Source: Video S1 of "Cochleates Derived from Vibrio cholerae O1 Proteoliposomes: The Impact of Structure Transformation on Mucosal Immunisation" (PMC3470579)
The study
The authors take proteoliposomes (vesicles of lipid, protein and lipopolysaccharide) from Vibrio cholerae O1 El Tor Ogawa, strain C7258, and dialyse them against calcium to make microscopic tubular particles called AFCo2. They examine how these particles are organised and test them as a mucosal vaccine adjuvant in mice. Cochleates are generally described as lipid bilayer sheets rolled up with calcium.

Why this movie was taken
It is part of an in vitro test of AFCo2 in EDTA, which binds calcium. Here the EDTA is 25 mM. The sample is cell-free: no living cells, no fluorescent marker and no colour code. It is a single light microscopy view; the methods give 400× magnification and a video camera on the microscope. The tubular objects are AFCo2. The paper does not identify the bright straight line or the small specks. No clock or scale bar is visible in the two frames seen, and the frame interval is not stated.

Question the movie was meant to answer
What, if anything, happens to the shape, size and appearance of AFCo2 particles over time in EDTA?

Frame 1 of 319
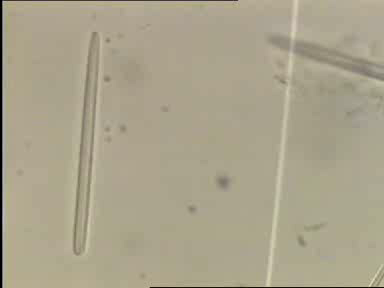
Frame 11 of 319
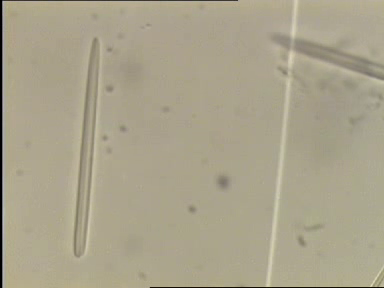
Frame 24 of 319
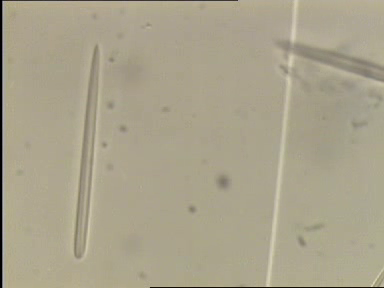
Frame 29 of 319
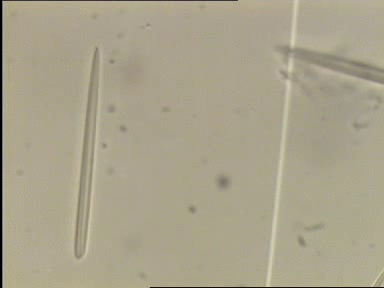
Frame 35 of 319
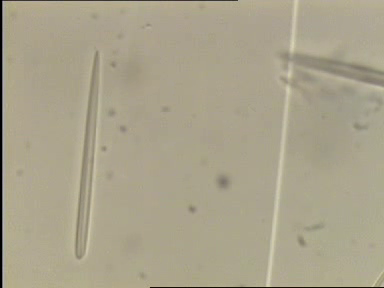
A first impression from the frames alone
A nearly parallel-sided tubule becomes a full-length cone, which strictly uniform surface erosion should not produce. Seen: at frame 1 the sides are nearly parallel and only a short end region tapers. By about frame 41 the taper covers roughly the upper half, and by frames 78-118 almost the whole tubule is a long, straight-sided cone. The notes explain the one-sided shortening by even surface loss on an existing taper. Geometrically, though, even inward loss from parallel sides keeps them parallel and cannot lengthen the tapered zone. So either a very slight full-length taper was present from the start, or loss was graded along the length. One structural explanation is a rolled multilayer whose sheet edges are exposed at one end: calcium is stripped from those edges and each wrap retreats axially, outer wraps furthest, so the stack telescopes into a cone. A gradient of EDTA along the tubule is an alternative.

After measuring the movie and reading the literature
One calcium-held lipid rod thins unevenly into cone
In one filmed lipid rod losing its calcium, places that began equally wide thinned at clearly different speeds, faster toward one end, so half the rod became a cone; the cause was not tested and it was seen measurably in only this rod.

What is missing comes first. Whether the rod or the fluid around it caused this was not tested and cannot be: there is one movie, one fully visible tubule, no control, and unknown EDTA entry.

Calcium holds these scrolls together, so EDTA should take them apart. The reader saw one tubule become a cone and argued that even loss from parallel sides could not do it. For 1 of 1 measurable tubule the geometry holds. At first the sides are parallel, 13.3-14.3 px wide over the first 134 px; the last quarter already tapers. The tapered share grows to about half by frames 90-118. The 'full-length cone' is therefore overstated.

The decisive test compares places of equal starting width. By frame 118 the loss was 4.8 px near the blunt end and 11.2 px at 134 px. No material landmark exists, so I allowed the blunt end to lose up to 30 px: the contrast narrows to 5.3 against 8.1 px but remains. Three thresholds and halo spacing agree in direction, and static objects keep their size. Uniform recession misses the outlines by 1.8-2.4 px rms under every alignment. The reader's refutation condition is not met.

Why graded? A rate fixed by position, strongest at the tapering end, fits to 0.26-0.29 px and predicts later outlines from early ones to 0.56-0.72 px. Layer edges retreating at one speed fit to about 0.84 px; with outer wraps faster, the reader's own version, 0.52-0.56 px, but prediction stays at about 1.1 px. So telescoping is possible but not specifically supported. Against my own reading, the early-only fit gives a different gradient, so the rates are not strictly constant.

A fixed gradient is also what a chemical gradient would give. A passive one should vanish within about a second over this distance (inference), yet depletion could sustain one. The neighbour loses only about 1-2 px in 100 frames and a third tubule retreats, so behaviour is not the same across the field. Neither repeats the measurement.

The paper shows this tubule in Fig 6, taper included, but in the passages read reports only shrinkage and disappearance; Table 1 counts particles. Its electron micrographs show ragged ends with exposed layers, a possible but unlinked reason for polarity. The opened papers give only that EDTA returns cochleates to vesicles. My searches, of open titles and abstracts, found no shape kinetics of a dissolving cochleate.

What is new is a modest measurement on one particle. Reversing controlled EDTA flow part-way would separate gradient from polarity.

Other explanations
1. Uniform recession on a pre-existing taper: about 2%. With the measured shaft loss it leaves length at 214 px or more through frame 137 (214 is the end of the measured grid); observed 205, 175, 139, 123 px at frames 41, 78, 118, 137. Its best free fit still predicts 219, 215, 199, 172 px. Allowing 30 px blunt-end loss gives 1.82 px rms.
2. Thinner parts dissolve faster: about 5% as sole cause. Squared-width model 1.2-2.1 px error from frame 42 on; it was slightly better than uniform up to frame 102. 1/width model fits early frames well (0.48 px) but predicts late ones badly (5.3 px).
3. Layer-edge retreat (the reader's telescoping). In favour: thinning rises with local slope, 0.045 to 0.105 px/frame. Against: constant axial edge speed fits to 0.83-0.84 px and predicts to 1.45 px. The reader's actual version, outer wraps faster, was tested after the first submission: 0.52-0.56 px fit, 1.09-1.15 px prediction, better than constant speed but still about twice the error of the fixed gradient. Not excluded, not specifically supported; contained in the 45% above. Single layers (nm) cannot be resolved.
4. Attack strongest near the moving tip: 0.49-0.52 px fit but 1.5-1.6 px prediction. Less good than a fixed gradient.
5. EDTA gradient or depletion: about 40%. A fixed gradient in space gives exactly the preferred form, and the neighbour about 200 px away thins far less. Against: diffusion over about 23 um should take under about 1 s (my estimate), and visible tips point up, left and upper right.
6. Focus, tilt, drift: unlikely. Static controls are steady and four width measures agree in direction.

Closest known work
Nearest: PMC3470579 (opened, the source). Same tubule and EDTA; reports shrinkage, disappearance and about 503 nm vesicles. What is left as new is only the measurement that loss is graded along this one tubule, and that uniform recession fails.
PMC10512065 (opened): introduction states that EDTA makes cochleates lose structure and return to large vesicles; no time-lapse or taper in the passages found.
PMC3582446 (opened): AFCo1 pilot production, shape checked by light microscopy; no EDTA passage found.
PMC9413830 (opened): charge and shape of chiral scroll assemblies; the passages found do not treat end-graded loss.
PMC13689365 (opening of abstract only): unrolling of bacterial R-body scrolls; different material and process.
Uneven dissolution of rods is general physical chemistry (established knowledge, no paper opened); a check gave no lipid-scroll match.

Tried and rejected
A steepest-gradient width estimator jumped between walls on thin parts; replaced by fixed-threshold outer width. The mark near y=160 was rejected as a fiducial because it stays after the tubule has gone, so no material landmark exists. First neighbour measurement used the wrong rows. Neighbour halo widths: 12 to about 10-11 px at x=345 and 13 to about 11 px at x=372 between frames 90-104 and 190-204; so it thins slowly, not zero as my first report implied. Its values near x=320 before frame 150, and at x=372 in frames 205-219, are unreliable. Third tubule: threshold count failed when faint, kymograph only. Single-variable regression: position R2 0.67, slope 0.48, distance to tip 0.39, width 0.09; these variables are correlated. My first plain sentence said 'four times faster'; that came from the already tapered end and is withdrawn.

